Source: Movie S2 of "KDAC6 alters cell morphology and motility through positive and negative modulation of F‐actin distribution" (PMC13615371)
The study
The authors compare wild-type HT1080 human fibrosarcoma cells with lines carrying KDAC6 with one of its two catalytic domains inactivated (6CD1m, 6CD2m) and with a KDAC6 knockout (6KO), asking what each domain does in cell shape, motility and F-actin organisation.

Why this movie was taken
It is the 6KO example in a set of four, one per line, filmed live to complement measurements on fixed, phalloidin-stained cells. 6KO cells were made with CRISPR/Cas9 (four isolates pooled), plated sparsely in plastic wells and transiently transfected with Lifeact-EGFP, which binds F-actin. Left panel: phase contrast, all cells. Right panel: Lifeact-EGFP fluorescence in greyscale, same field; only transfected cells are visible there. Incucyte imaging at 20X, one image every 5 min; printed clock (h:min) runs 0:00 to 5:00. Scale bar 50 µm.

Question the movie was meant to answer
How do cells lacking KDAC6 move and change shape, and where is F-actin in the cell relative to any movement?

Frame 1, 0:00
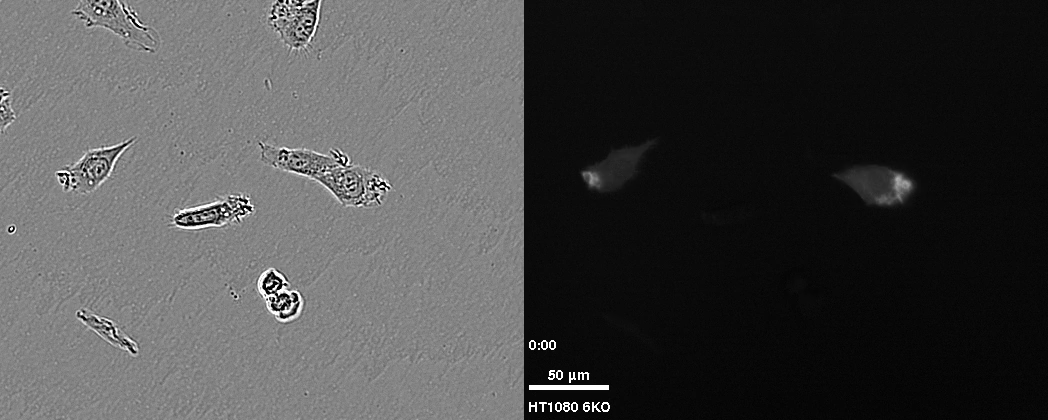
These HT1080 fibrosarcoma cells crawl by coupling actin assembly, which pushes the membrane out, to adhesion and to myosin contraction, which pulls the rear in. KDAC6 is a mostly cytoplasmic deacetylase. In other work it removes acetyl groups from α-tubulin and from the actin-binding protein cortactin [PMC4526867], and its inhibition often slows migration [PMC3676797], probably through altered adhesion turnover and actin branching. Here the whole protein is gone, so the movie asks whether cells can still polarise and travel, and whether F-actin sits at the end that leads.

The cells are already polarised at the start. Both clearly Lifeact-positive cells concentrate F-actin at one blunt pole, in a knotted, ring-and-ridge texture, while the opposite end tapers to a point with little signal. Phase contrast shows folded, irregular membrane at the same poles, and an untransfected cell between them carries a similar tuft, so Lifeact expression is unlikely to cause it. The folds are probably dorsal ruffles, though blebs or a contracted rear could look similar, and piled-up membrane thickness adds to the brightness. A single frame cannot say which end is the front. One slender, folded sliver shows no clear nucleus, and one rounded pair may be recently divided or poorly attached.

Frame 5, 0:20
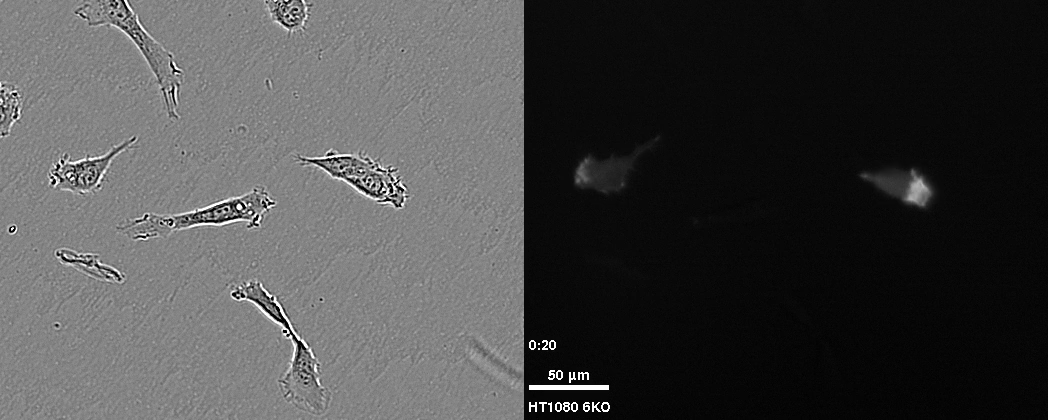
The Lifeact-bright cell now shows which end leads: its F-actin-rich pole advances about 12 µm in 20 min. The tapered tail retracts slightly further, mostly in one 5-min step, so the cell shortens. A late, abrupt tail release fits myosin pulling on adhesions until they yield, though neither is labelled. The front's actin remodels from ring to band to compact cap while staying at that pole, supporting ruffles over a contracted rear. Its untransfected neighbour also travels tuft-first.

The other Lifeact cell barely travels despite similarly polarised F-actin, so enrichment alone does not ensure movement. The central cell nearly doubles its length, sending a protrusion from the end opposite its tuft, so it now extends both ways. The slender sliver is a crescent-shaped crawler, moving broadside by roughly 40 µm. It is only about 10 µm wide and no nucleus can be made out, so it may be an anucleate fragment; enucleated cells elsewhere still polarise and migrate [PMC7500557]. The rounded pair blebs, then spreads apart, still joined by a thin bridge, as daughters probably do after division. Without KDAC6, cells clearly still polarise and crawl.

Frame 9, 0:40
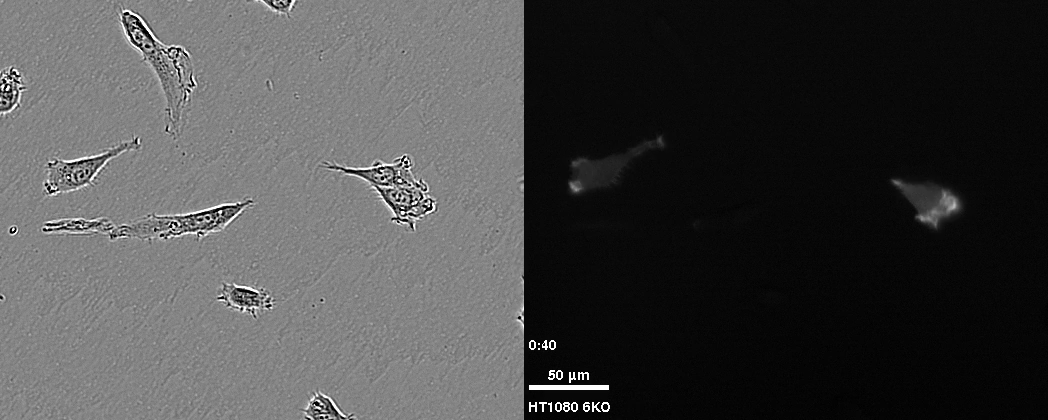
The Lifeact-bright cell now couples its two ends. Its front and tail each advance about 19 µm in fairly even steps, so it travels at nearly constant length with its rear released continually rather than in one jerk. The F-actin cap spreads into a band, then divides into two ridged lobes as the front broadens, consistent with protrusion competing at separate sites. Its untransfected neighbour travels alongside, its tuft fanning away.

The central cell shows that a tuft need not mark a lasting front: this end narrows, then pulls in about 13 µm in the last 5 min, while the body shifts toward the newer protrusion, probably a polarity reversal. The slower Lifeact cell flattens its blunt pole and gains F-actin at its tail tip, so both ends may now pull against each other.

The crescent-shaped cell keeps moving broadside until it meets the central cell. The presumed daughters' bridge thins and is gone by 0:35, through either traction or abscission.

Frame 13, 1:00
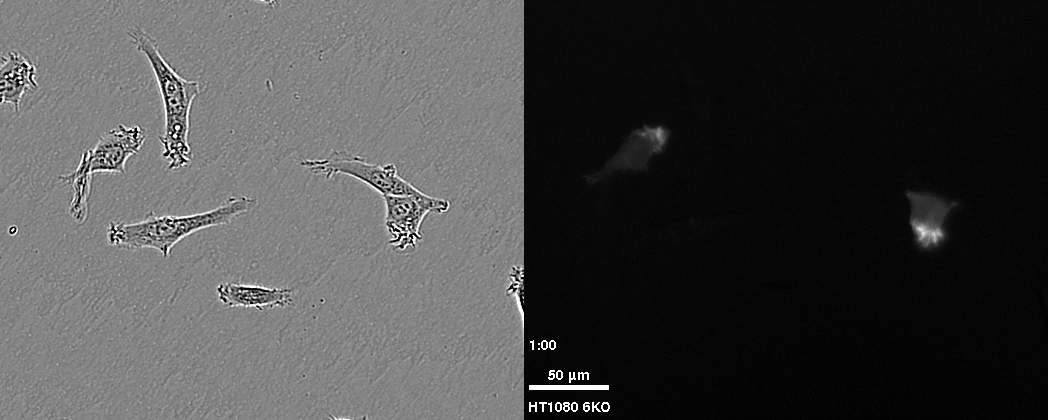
The Lifeact-bright cell settles the competition between its two lobes and turns. One lobe is drawn onto a neck, shrinks and loses its F-actin by 0:55, while the other advances about 14 µm and builds a bright, ridged fan. The old tail follows by a similar distance, and the losing lobe becomes a second trailing point. Fronts probably compete for Rac signalling, actin regulators or membrane tension, none of them labelled here.

The slower Lifeact cell reverses its F-actin polarity: its blunt pole dims by 0:50, then tapers and pulls in, while the former tail widens into an F-actin-rich, ruffled end. That end has barely advanced, so actin repositioning precedes any clear travel. The crescent-shaped cell reaches its old front meanwhile, suggesting contact inhibition, but the tail tip gained F-actin before contact.

The central cell's reversal holds: its body and nucleus slide toward the newer end, which now carries the ruffled tuft, while the original front stays a slender taper. An untransfected cell above it gathers its side ruffles at one end and advances that way, so repolarisation without KDAC6 is not confined to transfected cells.

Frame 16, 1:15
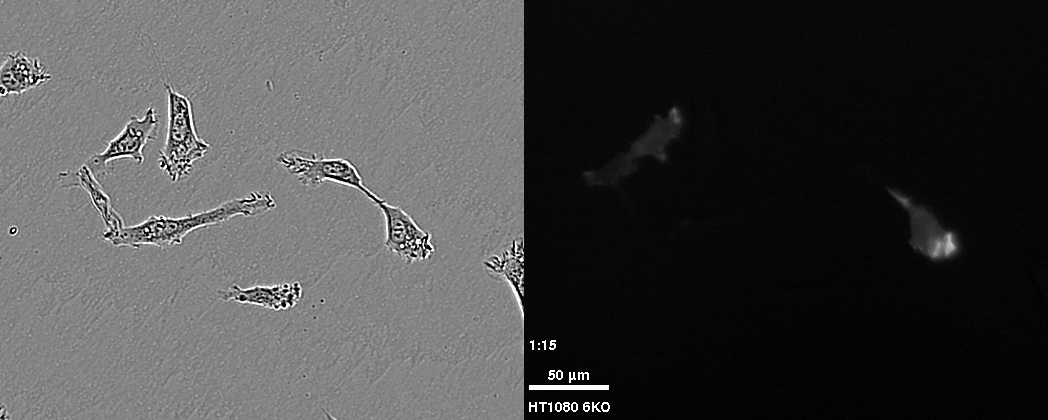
The Lifeact-bright cell and its untransfected neighbour now pull apart while still joined at their rears. The neighbour withdraws its end and moves away, drawing the Lifeact cell's tail tip backward by about 12 µm. The F-actin front meanwhile shifts by a similar distance the other way, changing from block to broad band to two ridges. Signal rises along the thinning tail, fitting F-actin bundled under tension, though a rounder cross-section could add brightness. The second trailing point is absorbed by 1:05.

The upper untransfected cell releases its tail: the tip retracts about 40 µm, fastest after 1:10, leaving faint strands that are probably retraction fibres. Its front gains only about 8 µm, so rear detachment can be large and abrupt without KDAC6.

The slower Lifeact cell's reversal now produces travel: its new F-actin-rich end advances about 14 µm. That end also narrows and dims, while its anchored rear stretches, so persistence is uncertain. The central cell begins to undo its own reversal. Its original end extends about 12 µm and regains a small ruffled tuft, while the newer end smooths once the crescent-shaped cell reaches it. The extension starts by 1:05, before that contact, so contact is not its trigger.

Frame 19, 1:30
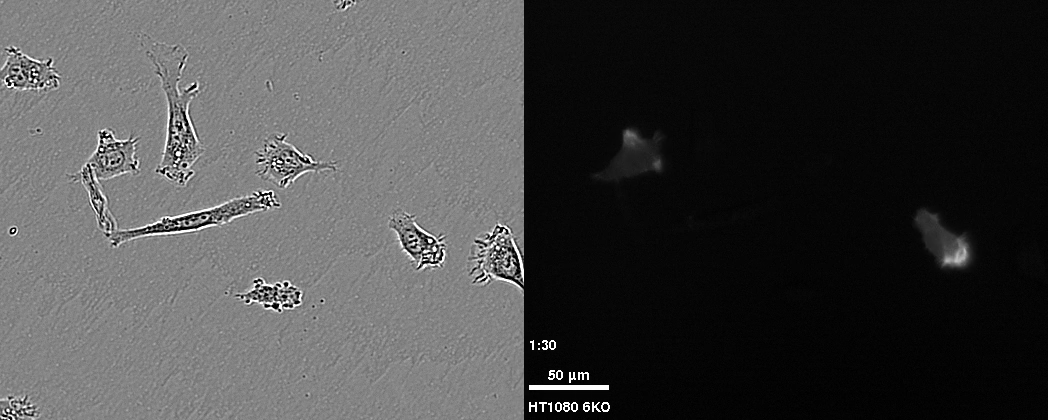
The Lifeact-bright cell breaks free of its neighbour by 1:20, and the joined ends recoil: its tail tip springs forward about 24 µm and the neighbour's trailing end about 40 µm in one 5-min step. This fits release of stored tension. The front gains only about 9 µm over the whole interval, so actin remodelling there continues largely independently of the rear. The F-actin band breaks into ridges and re-forms at the leading edge, while the rear stays dim, stops retracting and blunts.

The slower Lifeact cell's reversal fails. Its leading end dims, then pulls in about 15 µm after 1:25, and F-actin appears at two new corners without net travel.

The upper untransfected cell turns its released tail into a protrusion, spreading a thin, branched sheet about 30 µm, mostly after 1:25, over ground where it left strands; retraction fibres may guide it. The central cell's body slides toward its far end. Its contact with the crescent-shaped cell opens at 1:25 and re-forms by 1:30, so any contact inhibition there is short-lived.

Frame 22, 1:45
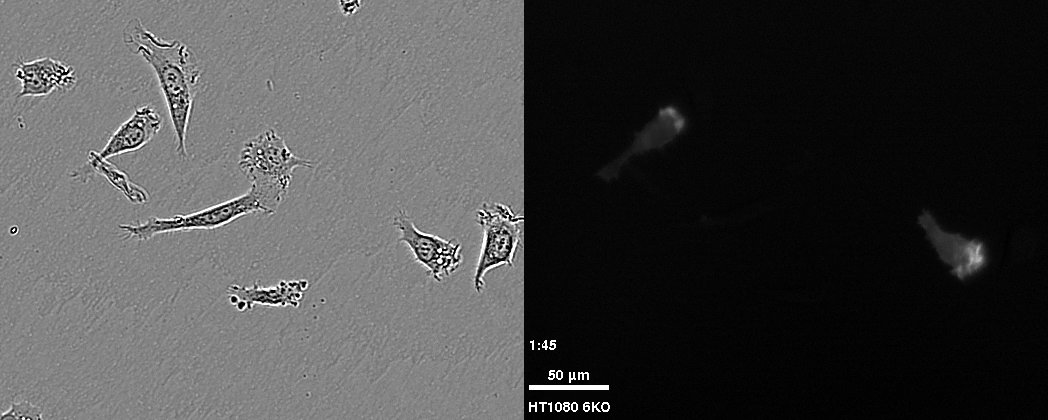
The upper untransfected cell completes a polarity reversal. Its released tail, now a wide sheet with a folded margin, advances about 8 µm, while the former ruffled front narrows and pulls in by nearly 20 µm, mostly between 1:35 and 1:40. The old front becomes a pointed rear, as expected if protrusion at one end lets contraction dominate at the other.

The slower Lifeact cell repolarises again, sending a front out between its two F-actin corners. At 1:35 this protrusion is still dim while one corner stays bright; by 1:40 F-actin concentrates at its tip, so visible enrichment follows the outgrowth here, though a thin sheet would look faint at first. The front gains about 20 µm against a fixed tail, stretching the cell.

The Lifeact-bright cell's front advances about 10 µm as its actin cycles from two ridges to a compact mass to a fan, but its tail holds. The crescent-shaped cell swings clear of the central cell, whose far end is meeting a ruffled neighbour through a thin sheet.

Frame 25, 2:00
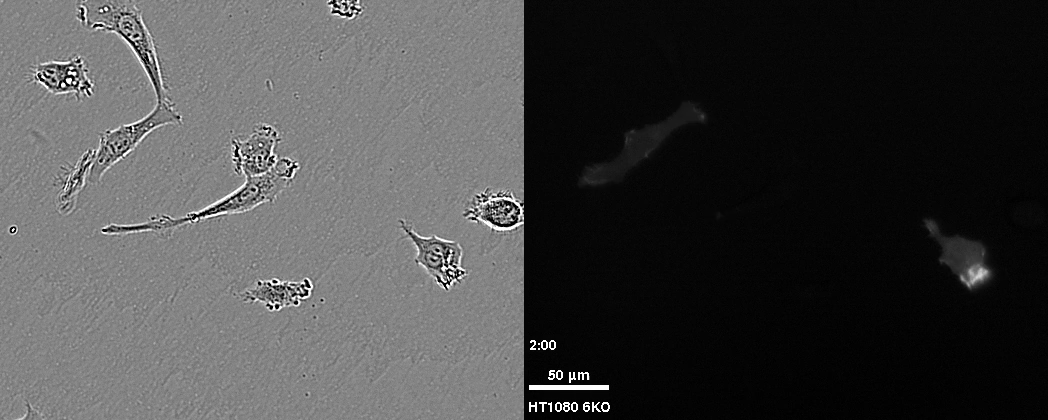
The Lifeact-bright cell steers by repeating its earlier lobe competition. Its F-actin band splits toward two corners at 1:50; the side corner fades, and by 2:00 one ridged cap remains at the other, where the edge has gained about 8 µm. The tail narrows to a neck and follows only slightly.

The slower Lifeact cell lengthens by roughly 20 µm, both ends extending, while its F-actin cap largely disappears. Visible enrichment is therefore not needed for elongation, although spreading thinner also dims the signal. Its front meets the upper untransfected cell's tail by 1:55; the rear broadens beside the crescent-shaped cell, which has swung around it.

The upper cell's reversal persists: its sheet advances out of view and the new tail follows about 30 µm. The central cell's nucleus moves roughly 25 µm toward its far end while the opposite process stays out and thins, so body translocation precedes rear release. The cell at the field edge pulls in its tail between 1:50 and 1:55 and rounds up, through detachment or possibly mitotic entry.

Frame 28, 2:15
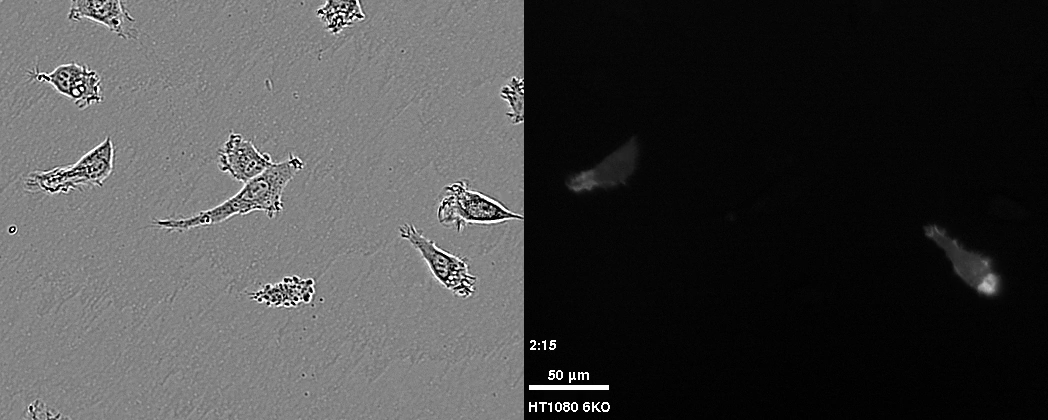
The slower Lifeact cell abandons its newest front. That end is drawn into a strand shared with the departing upper cell. The strand parts by 2:10 and both ends recoil roughly 25 µm by 2:15, so neighbours pulling apart probably load the rear until adhesion fails. The Lifeact cell shortens from about 90 to 55 µm, and only then does F-actin visibly build at its opposite end, which has gained about 10 µm. Rear collapse thus precedes enrichment here, though shortening also concentrates signal. The crescent-shaped cell lies against this end, obscuring the boundary.

The central cell now releases its thin process, about 33 µm, fastest before 2:05, completing the delayed rear release while its far end holds against the neighbour.

The Lifeact-bright cell stretches and narrows: its actin goes from a band to a compact cap as the front gains 5–8 µm, while the fixed tail tip acquires small F-actin spikes.

The rounded edge cell respreads into a broad front with a pointed tail, so mitotic entry is unlikely.

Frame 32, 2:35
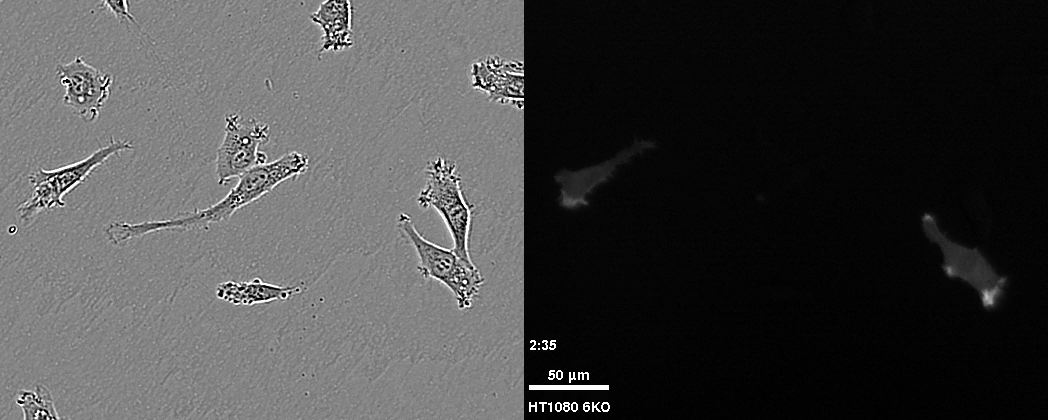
The Lifeact-bright cell shifts its side protrusions away from a neighbour, much as contact inhibition would predict. That neighbour pulls its tail in from the field edge by at least 20 µm between 2:15 and 2:20, then touches the Lifeact cell's flank where an F-actin patch has just appeared. The patch is gone by 2:25, and another forms on the opposite, free side by 2:30. The neighbour then elongates with its ruffled end leading away, still joined at its rear. One encounter cannot prove cause. The Lifeact cell's front gains about 8 µm as its cap opens into ridges and gathers again at one corner; its tail first extends backward about 8 µm, then holds.

The slower Lifeact cell keeps its F-actin-rich end, but its dim opposite end extends about 14 µm, mostly after 2:25, again showing growth without visible enrichment. The longer cell of the touching central pair sends out its slender process about 30 µm after 2:25, while its nucleus barely moves. Below them, an untransfected cell travels about 22 µm, blunt end first.

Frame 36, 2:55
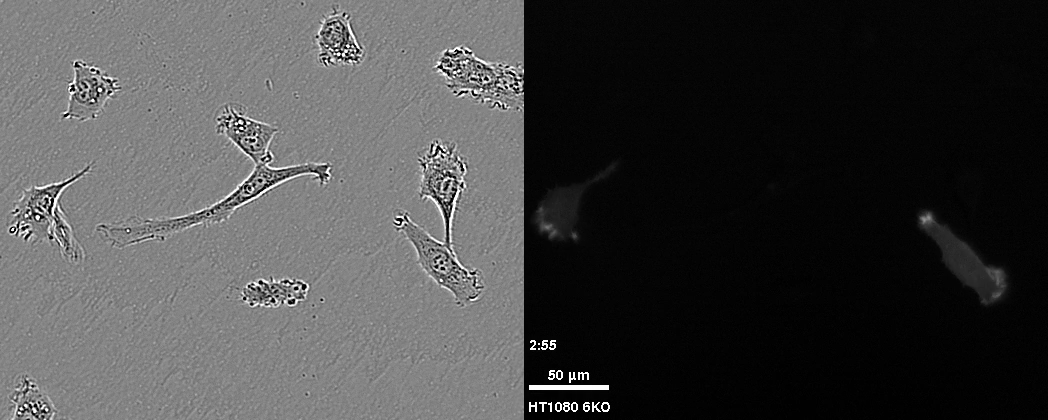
The slower Lifeact cell now travels with steady polarity, front first and rear second. Its F-actin-rich end advances about 20 µm, passing from ridges to a compact band to a broad fan, while its tail holds until 2:45, then retracts about 17 µm in 5 min and another 5 µm after. The dim tail extension reported earlier was therefore temporary. The crescent-shaped cell slides out along its flank.

The Lifeact-bright cell shows the opposite: lively actin without travel. Front F-actin fades by 2:50 as patches build along the free flank, then the flank clears and ridges return at the original front, with spikes at the tail tip. Its departing neighbour gains about 12 µm and thins their junction to a strand, probably loading both cells.

The longer central cell extends its near end about 15 µm and widens its far process, its nucleus barely moving, so it stretches rather than travels. The blebbing untransfected cell below swings back over the ground it had crossed: its tail blunts by 2:50, before its old front pulls in about 13 µm. New protrusion precedes collapse there, but such shuttling need not be a lasting reversal.

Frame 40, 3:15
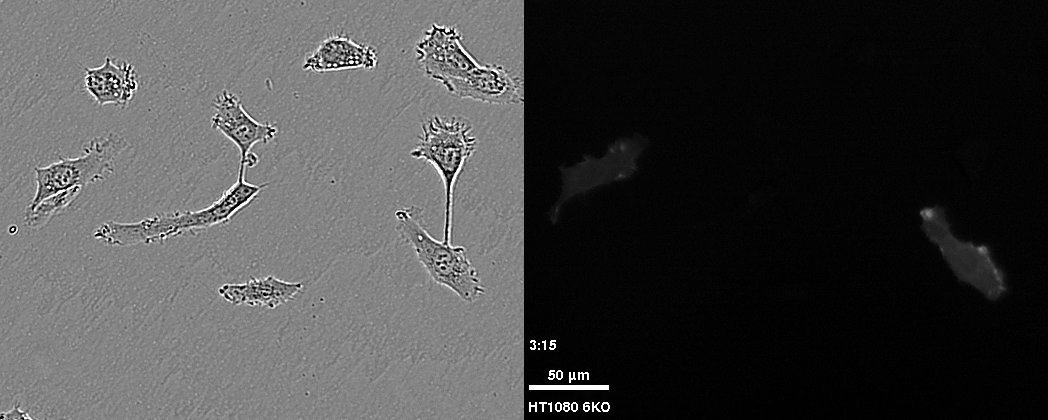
The slower Lifeact cell reverses once more, after about 45 min with the other end leading. Its tail starts to widen by 3:00 while F-actin still edges the old front. By 3:05 that front has tapered and lost its enrichment, and only at 3:10 does an F-actin network appear in the new one. The new front gains about 22 µm and the nucleus follows, so outgrowth again precedes visible enrichment. The crescent-shaped cell stays against its flank.

The longer central cell extends slightly until 3:05, then loses its process beyond the junction, about 40 µm in 5 min, probably by adhesion failure under contractile load. Its opposite end holds, and its partner, moving away, is left on a thin strand.

The Lifeact-bright cell still does not travel: its F-actin scatters into marginal patches, then gathers at the former tail, now blunter, and along the flank near its neighbour's strand. That neighbour advances about 14 µm, lengthening the strand without yet breaking it.

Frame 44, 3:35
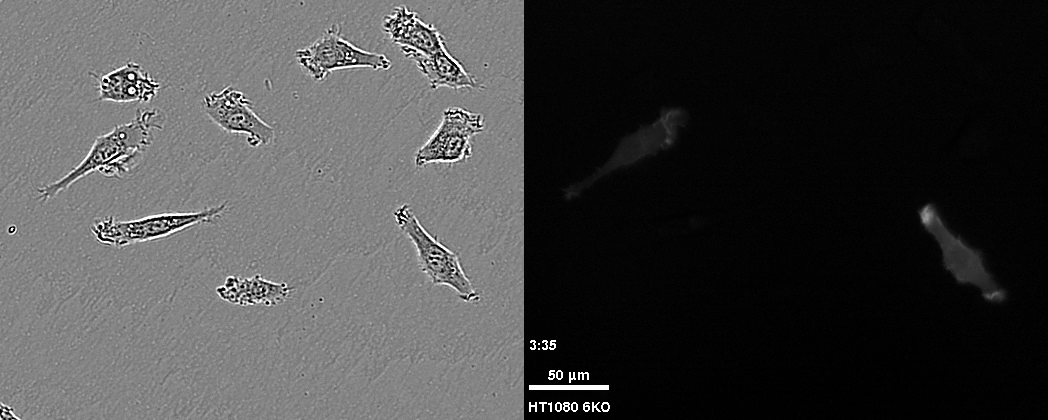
The slower Lifeact cell keeps its latest polarity and now travels well: its new front gains about 29 µm. The tail thins and extends slightly by 3:20, then follows by about 22 µm in repeated steps, so release keeps pace with protrusion. Front F-actin moves from side ruffles to a flank spot to a ridged rim by 3:35, while the tail tip shows only small, dim spikes. The crescent-shaped cell travels along its flank.

Both long strands part. The central pair separates by 3:20, and the longer cell's freed end recoils about 20 µm while its far end holds. The Lifeact-bright cell's strand lasts until 3:25 and is gone by 3:30, its neighbour drawing in roughly 35 µm of rear, as expected when tension outlasts adhesion. The bright cell's flank F-actin clears before that break. Its F-actin then alternates between its two ends, finally stronger at the upper one, without net travel, so release alone does not restore a dominant front.

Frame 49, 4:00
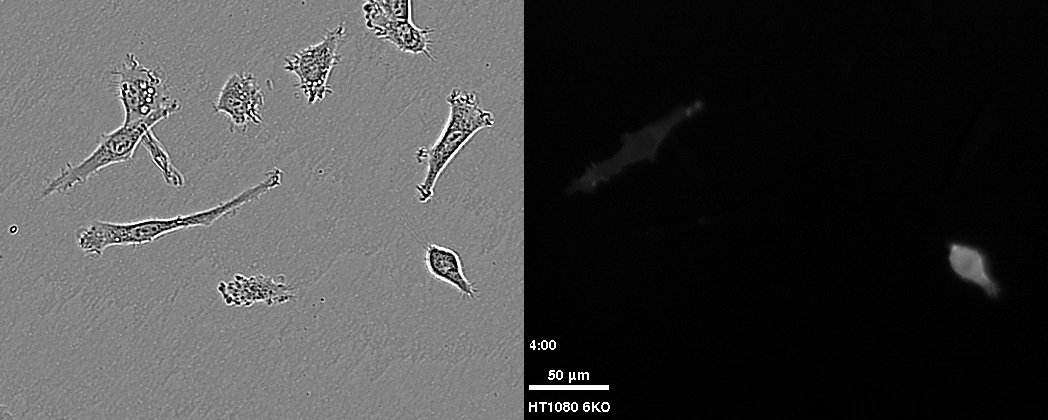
The Lifeact-bright cell ends its contest between poles by rounding up. F-actin swings toward the lower end by 3:45. The upper end then respreads as a dim sheet and regains a cap at 3:55, so outgrowth again precedes enrichment. By 4:00 that capped end has pulled in about 25 µm while the lower tip stays largely held, so enrichment does not guarantee anchorage. Early mitotic rounding fits well, because the body becomes thick and compact rather than simply losing one end, although adhesion failure under contraction could start the same way. The spread area falls by about a third while total Lifeact signal rises only about 5%, so the brighter body mainly reflects thickness, not new F-actin.

The slower Lifeact cell draws in its tail by 3:45, as its F-actin-capped front meets an untransfected cell. Its front then narrows to a few bright spots, and the rear regrows about 17 µm as a broad, ragged, dim end, which fits contact inhibition. The crescent-shaped cell swings out from beneath as a spindle.

The longer central cell stretches from roughly 80 to 135 µm, mainly at its slender end, while its nucleus barely moves: without KDAC6, elongation remains separable from travel.

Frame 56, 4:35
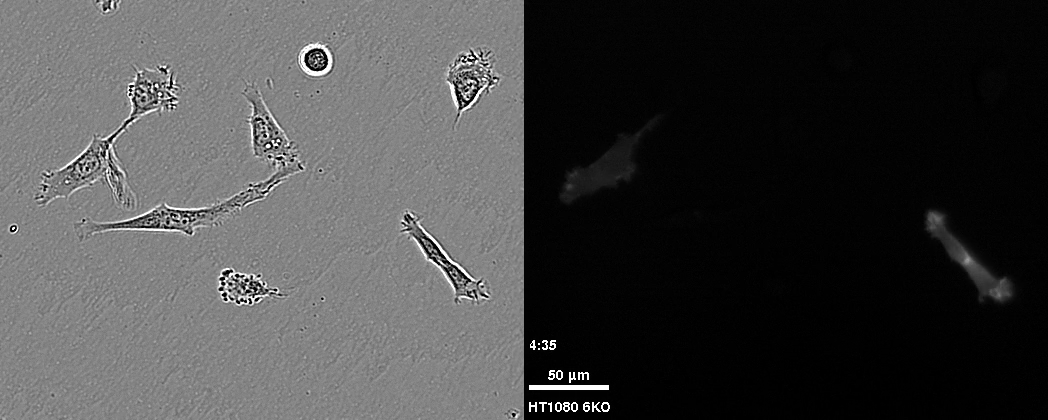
The Lifeact-bright cell divides. It rounds up by 4:10 with F-actin in a cortical rim, which in other cells resists pressure and stiffens the mitotic cell. In HeLa cells, silencing HDAC6 interfered with this rounding [PMC7795263]; here it looks complete. A furrow is present by 4:20 and two lobes by 4:25, dividing along the former long axis, as expected if cell shape or retraction fibres orient the spindle. F-actin forms a bright band between the daughters at 4:30, then shrinks to a spot on a narrow waist, fitting contractile-ring closure, though abutting membranes could add signal. The outer poles spread oppositely, reaching about 75 µm end to end, with F-actin-rich tips. Cytokinesis and repolarisation thus proceed without KDAC6.

An untransfected cell blebs and rounds by 4:20, probably entering mitosis.

The longer central cell starts to reverse: its broad, ruffled end tapers by 4:30, about when its slender end meets its former partner, and the nucleus moves about 15 µm that way after 4:20.

The slower Lifeact cell completes its reversal after contact: its old front dims and tapers to a strand as the nucleus shifts about 20 µm toward the broad end. The daughters' departing neighbour snaps in its tail by over 40 µm between 4:25 and 4:30.

